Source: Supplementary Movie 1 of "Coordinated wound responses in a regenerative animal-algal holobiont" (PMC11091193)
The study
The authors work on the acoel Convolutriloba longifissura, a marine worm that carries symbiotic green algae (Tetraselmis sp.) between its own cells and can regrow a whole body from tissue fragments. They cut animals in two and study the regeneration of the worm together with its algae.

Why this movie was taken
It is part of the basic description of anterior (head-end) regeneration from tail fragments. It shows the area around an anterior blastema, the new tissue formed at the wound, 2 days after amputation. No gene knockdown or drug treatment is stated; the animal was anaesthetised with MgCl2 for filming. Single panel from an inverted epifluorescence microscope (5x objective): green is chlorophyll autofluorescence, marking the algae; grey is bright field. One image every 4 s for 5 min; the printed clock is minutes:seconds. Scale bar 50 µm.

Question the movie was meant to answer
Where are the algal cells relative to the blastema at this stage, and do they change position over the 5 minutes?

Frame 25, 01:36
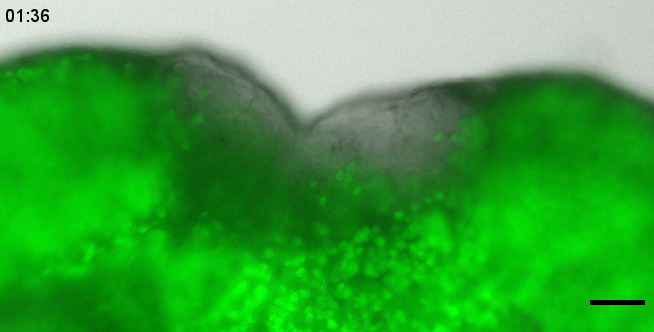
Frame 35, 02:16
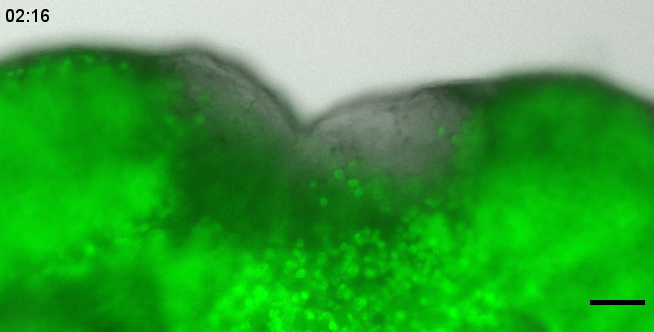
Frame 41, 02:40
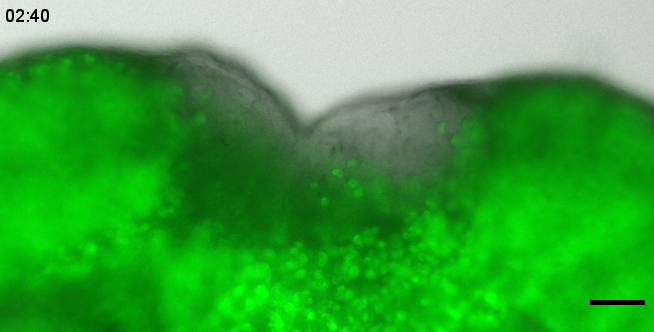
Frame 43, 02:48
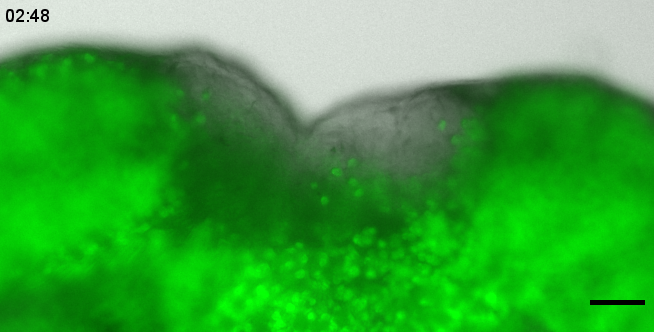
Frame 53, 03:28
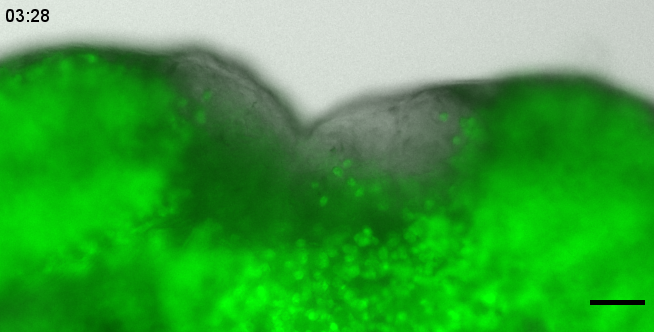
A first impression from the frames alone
One symbiont runs persistently toward the wound surface, then reverses, while its near neighbour barely moves. Frames and earlier notes: one alga creeps about 20 µm toward the front surface at about 8–10 µm/min for around two minutes, narrows, then rounds up and gives back about half the distance. The lobe outline beside it settles the opposite way, so stage drift and bulk tissue flow do not explain the run. Established knowledge: symbionts of a related acoel lack flagella in the host, and swimming would be much faster. Inference: the alga may sit inside or against a migrating host cell, be squeezed along an intercellular channel, or crawl or glide itself. A reversal with a shape change is what a moving carrier cell might produce, but tilting could mimic the shape change.

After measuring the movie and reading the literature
One alga creeps toward wound, then turns back
Beside the wound of a regenerating worm, one symbiotic alga sat still, crept about 22 µm toward the surface through tissue drifting the other way, turned, and came about half the way back; the paper already reports that algae move within the tissue and shows a similar outward run, and the movie does not show what drives it.

What drives the movement is untested. These movies have no host-cell label, no depth stack and no drug treatment, so the report rests on one alga in one animal seen in 2D.

That alga does what the first reader said. It rests at the border of flank and blastema for about 90 s, runs 21.9 µm nearly straight toward the front surface in frames 25-56, turns, and returns 11.9 µm in frames 58-76. A kymograph shows one unbroken inverted V in chlorophyll and in bright field. Mean speeds are about 10 µm/min each way, but speed varies twofold outward and fivefold on the return.

The tissue does not carry it outward. A bright spot in the host tissue, never closer than 7.8 µm to the alga, drifts rearward, as do other landmarks. Relative to that spot the alga goes 23.8 µm out and 10.0 µm back, so the true return is nearer 42% than half. The neighbour moves 0.9 and 1.2 µm over the same spans.

A migrating carrier cell is not supported. Texture beyond 6.5 px (about 6 µm) from the alga's centre stays mainly with the tissue; the ring just inside is ambiguous, and a thin or clear carrier would be missed. The shape change is small for this objective. The cell is elongated along its path, lies crosswise at the far end, then looks round. Turning is the likelier cause, but rising fluorescence shows that focus or light path changed too.

Is it unusual? A long run is: 2 of 85 long tracks reach 15 µm in two minutes, the other heading rearward with less certain identity. Shorter runs are common in the 3 dpa movie, 8-10 of 36, in mixed directions. Whether turning back is unusual cannot be said: only 5 runners could be followed long enough, and 2 returned 40% or more, this alga and one in the 3 dpa movie.

The paper has the core. It says algae are motile in the tissue, mostly restricted from the blastema at 2 dpa and moving in and out by 3 dpa, infers random dispersal, and shows a similar forward run in Fig 1i. Supplementary Fig 1 draws no algae in new tissue on day 2; a brief visit at the border qualifies that schematic but agrees with 'mostly restricted'.

What is left is small: numbers for one excursion, and an open question. In a related acoel the algae lose their flagella in the host. If that holds here, the creeping needs another motor, in the alga or in the host. Membrane-labelled confocal stacks with actomyosin and cilia inhibitors, and isolated algae, would decide.

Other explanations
Stage or tissue drift: excluded for the outward run (landmarks go the opposite way). It adds roughly 1.4 µm to the return. About 2%.
Depth or tilt alone: cannot make a 22 µm in-plane path. Tilt is the likelier cause of the shape change (about 65%), since the long axis swings crosswise and back within a few frames. Against pure tilt: integrated fluorescence rises about 1.4-fold from frame 25 to 75, so focus or light path also changes.
Mistracking: continuous trace in two channels. About 2%.
Squeezing along a channel: for, elongation along travel during much of the run; against, crosswise at the far end and round on a path partly retraced. Not excluded.
Migrating carrier cell: not supported, not excluded. Rings around A: 0-4.5 px co-moving r 0.88-0.90 (positive control, the alga itself); 4.5-6.5 px ambiguous (co-moving 0.71 and 0.76, tissue-fixed 0.76 and 0.56, at the two lags); 6.5-9 px co-moving 0.30 against 0.70-0.75 tissue-fixed; 9-13 px 0.03-0.05 against 0.75-0.81. Fixed illumination could raise the tissue-fixed values, and a thin or transparent carrier would be missed. About 20%.
Residual muscle contraction: neighbour and landmarks do not share the excursion. Under 5%.

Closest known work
Nearest: PMC11091193 (source; passages and figures opened): same animal, same motility, a similar forward run at 3 dpa. What is left: this alga's numbers and its turn and return at the 2 dpa border.
PMC4183113 (passages opened): S. roscoffensis review; symbionts extracellular, lose theca, flagella and eyespot, send projections between muscle and epidermal cells; no live movement in the passages found. Whether C. longifissura algae lack flagella was not found.
PMC10560497 (passages opened): motile stages imaged from cultures; no movement in the host in the passages found.
PMC6747060 (opened; no match for the acoel and algae terms).
PMC7779505 (listing only): Cassiopea algae inside amoebocytes in the mesoglea; intracellular, another phylum.
PMC4888484 (listing only): Chlamydomonas can swim or glide.

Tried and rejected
Phase correlation gave near-zero drift, contradicted by landmark tracks. A block-matching script failed. Some lobe landmarks merged or jumped and were not used. The first carrier test was replaced by rings with a positive control. Track Lup was not counted: it passes from one alga to another around frames 55-58. My first draft said the speed was constant, that texture co-moves clearly to 6.5 px, and that the reversal stands out; checks do not support the first two, and most runners were not followed long enough to judge the third. Pooled MSD exponents 1.23 (main, raised by tissue drift and by the few long runs) and 0.92 (Movie 2): no directed migration is claimed. I looked for the Fig 1i alga in Movie 2 frames by eye but did not track it.

